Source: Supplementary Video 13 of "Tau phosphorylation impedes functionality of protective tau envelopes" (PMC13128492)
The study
The authors use purified proteins and cultured cells to test how phosphorylation of tau affects tau envelopes (cohesive layers of cooperatively bound tau on microtubules) and how microtubules fare with the severing enzyme katanin.

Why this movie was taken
It is a cell-free TIRF assay comparing two microtubule types in one field, made from pig brain tubulin and fixed to glass: GMPCPP microtubules, on which earlier work found that tau does not form envelopes, and GDP microtubules with GMPCPP caps, on which it can. Both were preincubated with 120 nM phospho-tau (human tau from insect cells, not phosphatase-treated; magenta), chosen to give similar tau density on both. 100 nM katanin-GFP (yellow) is added at t = 0 with tau kept in solution. Caps contain 488-labelled tubulin, which may also show in the yellow channel. Single merged panel; individual microtubules are not labelled by type. Printed clock runs from -00:20 to 01:00 (read as min:s), 9 frames, about 10 s apart if evenly spaced. Scale bar 2 µm.

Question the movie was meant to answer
What happens to each microtubule, and to the tau and katanin signals, before and after katanin is added?

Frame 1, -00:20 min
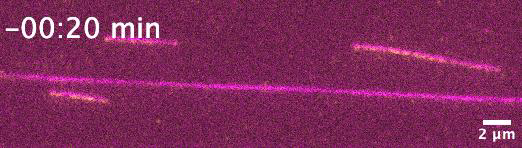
Tau is bound along four stretches of microtubule, and no katanin has been added yet. Tau's repeat region holds it to the outer lattice. From earlier work, at sufficient density tau can bind cooperatively into an envelope on GDP lattices, which it helps keep compacted, but not on the extended GMPCPP lattice (PMC13619133). Katanin is an AAA ATPase that grips tubulin tails and pulls subunits out of the wall until the microtubule breaks, and tau envelopes are known to hinder it. By matching phospho-tau density on the two lattices, the experiment asks whether protection depends on how tau is organised or simply on how much is bound.

One long microtubule crosses the whole field with continuous tau and little 488 signal, so it is probably a GDP lattice. Its last 1.5 µm or so at one field edge carries only about half as much tau and slightly more 488 signal, as a GMPCPP cap would. The three short ones, roughly 4 to 10 µm, carry tau nearly as densely as the long one and several times its 488 signal, so they are probably mostly GMPCPP, though types are not marked. The lowest is mixed: a stretch under 1 µm near one end has almost no 488 signal but the brightest tau on that microtubule, perhaps a short GDP segment between labelled pieces.

All four look unbroken. Tau on the long one is continuous but varies by about a third along its length, and this does not by itself show an envelope, since dispersed tau could look the same at this resolution.

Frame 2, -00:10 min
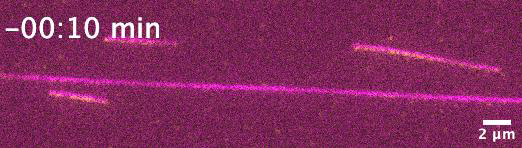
Before katanin arrives, phospho-tau and the microtubules are holding steady: all four keep their length and remain unbroken, and tau still covers each one at about the same level. Because tau remains in solution, this steady signal probably reflects binding balanced by unbinding, although single molecules are not resolved here. The small differences along the short microtubules are no larger than the noise between frames.

The 488 signal also stays on the short microtubules, as expected for tubulin built into the lattice. The lowest one keeps its short tau-rich stretch without 488 signal, so that pattern is a lasting feature of this microtubule. The slight sideways offset between 488 and tau is probably channel misalignment, not a second filament.

The long microtubule's survival is informative if it is GDP lattice, since uncapped GDP lattice generally depolymerises within seconds to minutes. The probable cap at one field edge, with a second cap out of view, could be holding it, as could bound tau or attachment to the glass. Over this short baseline, neither tau loss nor spontaneous breakage is visible, but tau's arrangement on the lattice remains unresolved.

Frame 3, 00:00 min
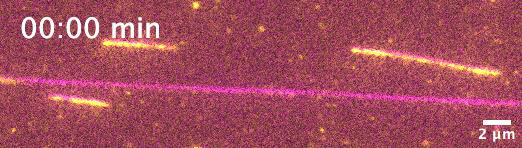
Katanin has arrived and binds the two kinds of microtubule very differently. Within one frame, all three short microtubules gain strong katanin-GFP signal along most of their length, about threefold above the 488 signal they had before. The background rises too, as expected with katanin now in solution. The long microtubule remains mostly tau-covered with almost no katanin, so phospho-tau at broadly comparable levels does not keep katanin off the short ones. This fits a cohesive envelope shielding a GDP lattice while dispersed tau leaves gaps on GMPCPP, although katanin might also differ in its affinity for the two lattices themselves.

Two exceptions follow the same rule. The tau-poor, 488-positive stretch of the long microtubule at the field edge takes up katanin at once, as expected for a GMPCPP cap. On the lowest microtubule, the tau-rich stretch lacking 488 signal stays poor in katanin between two katanin-coated pieces, as a small patch of enveloped GDP lattice would.

No microtubule has clearly broken, so katanin binding is visible before severing. Tau remains beside katanin on the short microtubules; on the longest it dips no more than on the katanin-poor long one, so katanin's arrival does not visibly displace it.

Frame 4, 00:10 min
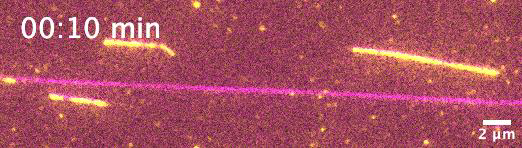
Katanin is now loading further onto the short microtubules and beginning to damage them. Its signal becomes stronger and more continuous on the longest of the three, while tau beside it stays at about its earlier level. Katanin and dispersed tau therefore seem able to occupy the same GMPCPP lattice, with no sign yet that katanin pushes tau off.

The upper one has acquired a sharp kink toward one end. Intact microtubules are stiff, so subunit removal has probably weakened the wall there and let a loosely attached end swing, without yet separating it. The lowest now looks divided in katanin signal, but tau runs unbroken and brightest across the divide. This is the stretch that lacked 488 signal before katanin came, so it is better read as lattice that excludes katanin than as a first cut.

The long microtubule keeps continuous tau and stays straight, with only a few katanin spots along it, some of which could be katanin on the glass. Katanin brightens at its edge stretch but does not spread inward, so the tau-covered lattice still resists it, consistent with an envelope.

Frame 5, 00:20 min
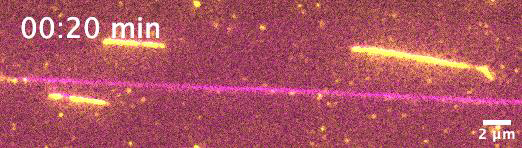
Katanin has now begun to cut the short microtubules apart, while the tau-covered length of the long one stays whole. The upper short microtubule has lost the roughly 1 µm end beyond its kink. This supports the earlier reading of the kink as a weakened wall: once enough subunits were pulled out there, the end probably broke off and diffused away. A narrow dip in katanin signal on what remains may be a second damage site, or just uneven binding.

The longest short microtubule now bends sharply about 1 µm from one end, with katanin thinned at the bend, probably the same weakening at an earlier stage. Elsewhere its katanin signal is still rising and its tau is down by about a fifth, the first tau loss visible on this lattice. Tau could be leaving with extracted tubulin or giving way to katanin. On the lowest, tau still bridges the katanin-poor stretch, so it remains in one piece.

On the long microtubule, the bright katanin stretch at the field edge has broken into weaker spots and its faint tau has fallen by about half. That unprotected piece, probably a cap, is being dismantled. The brighter tau beyond it remains continuous and nearly katanin-free, so katanin has not visibly eroded the protected lattice inward from there, as expected for a cohesive envelope.

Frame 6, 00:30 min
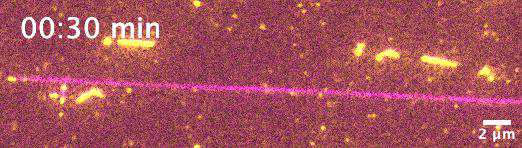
Katanin has crossed from damaging the short microtubules to fragmenting them. The longest, still continuous 10 s ago, is now about four pieces with gaps of roughly 0.7-1.5 µm that hold neither katanin nor tau. GMPCPP lattice barely depolymerises on its own, so the missing lattice was probably pulled apart by katanin or cut free and lost to solution. Breaks this close together, 20-30 s after binding, suggest damage accumulated at many sites before the wall gave way. The remaining pieces keep strong katanin, and one is now curved, probably weakened or partly detached from the glass.

The upper microtubule is cut near its far end, about 2 µm from the earlier katanin dip, which has not opened, so that dip was probably uneven binding. Its kinked end has lost a further 0.7 µm or so. The lowest has finally come apart: one piece is bent into a hook and the other is reduced to spots, while the tau-rich segment between them persists as a rod of about 1.3 µm that has swung upright, with katanin mainly at its two ends. Katanin has thus probably cut around that segment rather than through it.

The long microtubule stays unbroken with continuous bright tau, but its faint-tau edge stretch is mostly gone, leaving mainly one katanin spot. Katanin is therefore active throughout the field, and resistance belongs to the brightly tau-covered, katanin-poor lattice.

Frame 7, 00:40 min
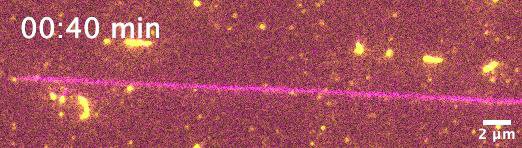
Katanin is now consuming the fragments it made. The largest remnant of the longest short microtubule shrinks from about 2.5 to 1.5 µm, mostly from one end, and its curved neighbour is down to a spot. The upper remnant has shortened too. Since GMPCPP lattice barely depolymerises unaided, katanin is probably pulling subunits from the newly exposed ends, or cutting off small tips that diffuse away; 10 s sampling cannot separate these. Katanin signal on the surviving pieces remains strong, so its overall loss reflects disappearing lattice more than unbinding.

The lowest microtubule's hooked piece has swung round into an arc, so it is probably held to the glass at only one or a few points. Its tau-rich rod beside it has not visibly shortened, although both neighbouring pieces have been eaten away or cut loose.

The long microtubule keeps continuous tau. The last katanin spot at its edge has dimmed by about half, and roughly 1 µm of faint-tau lattice that once reached the field edge is now missing. The bright-tau border beside it has held its place since before katanin, within about 0.3 µm. If this was a cap, bare GDP lattice would normally shrink by micrometres in this time, so an envelope is probably stabilising that end as well as excluding katanin.

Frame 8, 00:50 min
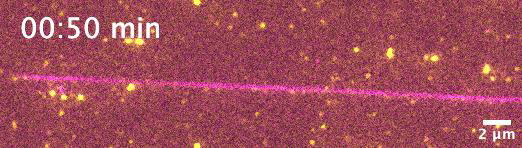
Katanin has nearly finished dismantling the short microtubules. The lowest one's arc collapses to a single spot, the roughly 2 µm upper remnant is now two separate spots, and the last rod of the longest one is down to a bright spot with a fainter neighbour. What remains is at or near the resolution limit, so these spots could be katanin on lattice stubs where the microtubule is anchored, or katanin stuck to the glass. One spot along the longest microtubule's old path brightens, perhaps by gaining katanin or catching a drifting fragment. The lowest microtubule's small tau-rich segment is still there, at about 1.2 µm and with little katanin along it, having outlasted the katanin-coated lattice on both sides. A tau layer can therefore apparently shelter even a very short stretch.

The long microtubule remains straight, with tau along its length and no clear retreat of its bright-tau end. A bright katanin spot persists beside it, but lies about 0.2 µm further off than the channel offset explains, so it is more likely on the glass than on this microtubule. Tau is somewhat faint along the neighbouring stretch, which was already among the weakest-tau parts of the lattice before katanin came, and no cut is visible there.

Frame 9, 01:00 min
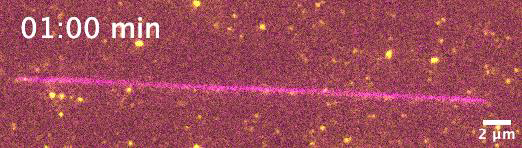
The long microtubule has now lost bright-tau lattice for the first time: the end that ran out of the field opposite the former katanin stretch now stops inside it, with at least 2.5 µm of tau-covered lattice gone in about 10 s. Perhaps its cap beyond the field was severed and GDP lattice depolymerised inward, carrying tau with it, or katanin cut here and the outer piece drifted off. No strong katanin spot marked this place beforehand, which argues for shrinkage. But the loss runs at 15 µm/min or more, about twice the average shrinkage measured on dynamic microtubules with tau present (PMC9589210), which leaves room for a cut. Sampling at 10 s cannot decide. Phospho-tau has therefore not protected this end indefinitely.

Tau remains continuous up to the new end, the opposite bright-tau end holds, and no internal gap appears. The katanin spot beside the microtubule has dimmed without a cut.

Several katanin spots from the short microtubules have faded or vanished; a few persist, probably on lattice stubs or glass. The small tau-rich segment of the lowest one is gone too, lost within this interval. At similar starting tau density, the likely GMPCPP lattices are essentially destroyed while most of the likely GDP one survives, consistent with envelope protection, though envelopes were not directly resolved.

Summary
Tau holds microtubules by their outer lattice, and katanin pulls tubulin out of the wall until it breaks. From -00:20 to -00:10, phospho-tau covered one long microtubule, probably GDP lattice with a tau-poor cap at one field edge, and three short ones, probably mostly GMPCPP; all were stable. At 00:00 katanin-GFP bound along the short ones despite their tau, but barely bound the long one except for that edge stretch. By 00:10-00:20 katanin had accumulated on the short microtubules, which kinked, bent and lost an end. The longest fragmented by 00:30, and by 00:50-01:00 mainly spots remained. Loss of katanin and tau signal there mostly followed loss of lattice. One exception was a tau-rich, katanin-poor segment of the lowest, about 1.3 µm, which outlasted its neighbours until 00:50. The long microtubule lost most of its edge stretch by 00:30, about 1 µm of faint-tau lattice, yet the bright-tau border beside it did not retreat. At 01:00 its opposite end had lost at least 2.5 µm, while the rest, about 33 µm, kept continuous tau. A cohesive envelope on the GDP lattice would explain this.

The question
The movie answers what happened clearly and why only partly. Before katanin (-00:20, -00:10), all four microtubules and their tau were steady. Afterwards, the three short ones bound katanin (00:00), were damaged (00:10-00:20), fragmented (00:30-00:40) and were essentially destroyed (00:50-01:00). On the longest, tau stayed near its starting level until 00:10, was about a fifth lower by 00:20, then disappeared with the lattice. The long one kept continuous tau and little katanin, with loss visible only near its ends. Broadly similar starting tau therefore did not give equal protection, which favours tau organisation over amount. However, lattice types are inferred, envelopes are unresolved, only one long microtubule is present, and there is no tau-free control for katanin's own lattice preference. The study's matching dephospho-tau movie shows the same pattern: tau-poor caps load katanin and vanish, while the tau-rich GDP-like core survives.

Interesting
Katanin covered the short microtubules by 00:00, but the longest broke at several places only between 00:20 and 00:30. Damage may have to accumulate before the wall fails. The delay is clear here, its cause uncertain. Faster imaging across katanin doses, with labelled tubulin to measure lattice loss, would test this.

Short microtubules kinked or curved before pieces disappeared, suggesting that partial extraction softens the wall. I am moderately confident, since loosened glass attachment could also allow bending. Electron or atomic force microscopy of kinks, or flow-bending before severing, could separate these.

The lowest microtubule's tau-rich segment lacked 488 signal before katanin, stayed katanin-poor and outlived both sides. It may be a short GDP stretch with its own envelope, which would suggest that protection is local. Confidence is moderate from one segment. Segmented microtubules with lattice types marked in separate colours would test this.

The long microtubule's two ends behaved differently: one bright-tau border held after its cap-like stretch disappeared, while the other end receded by at least 2.5 µm between 00:50 and 01:00 without a strong katanin spot marking the place. In the dephospho-tau movie, an end that lost its cap receded by only about 0.1-0.6 µm per 10 s, so this loss is unusually fast. Plus and minus ends may differ in stability under tau, or one may simply have been attached better or cut out of view. Confidence is low from one filament. Polarity-marked microtubules, imaged whole and faster with tubulin labelled throughout, would test this.

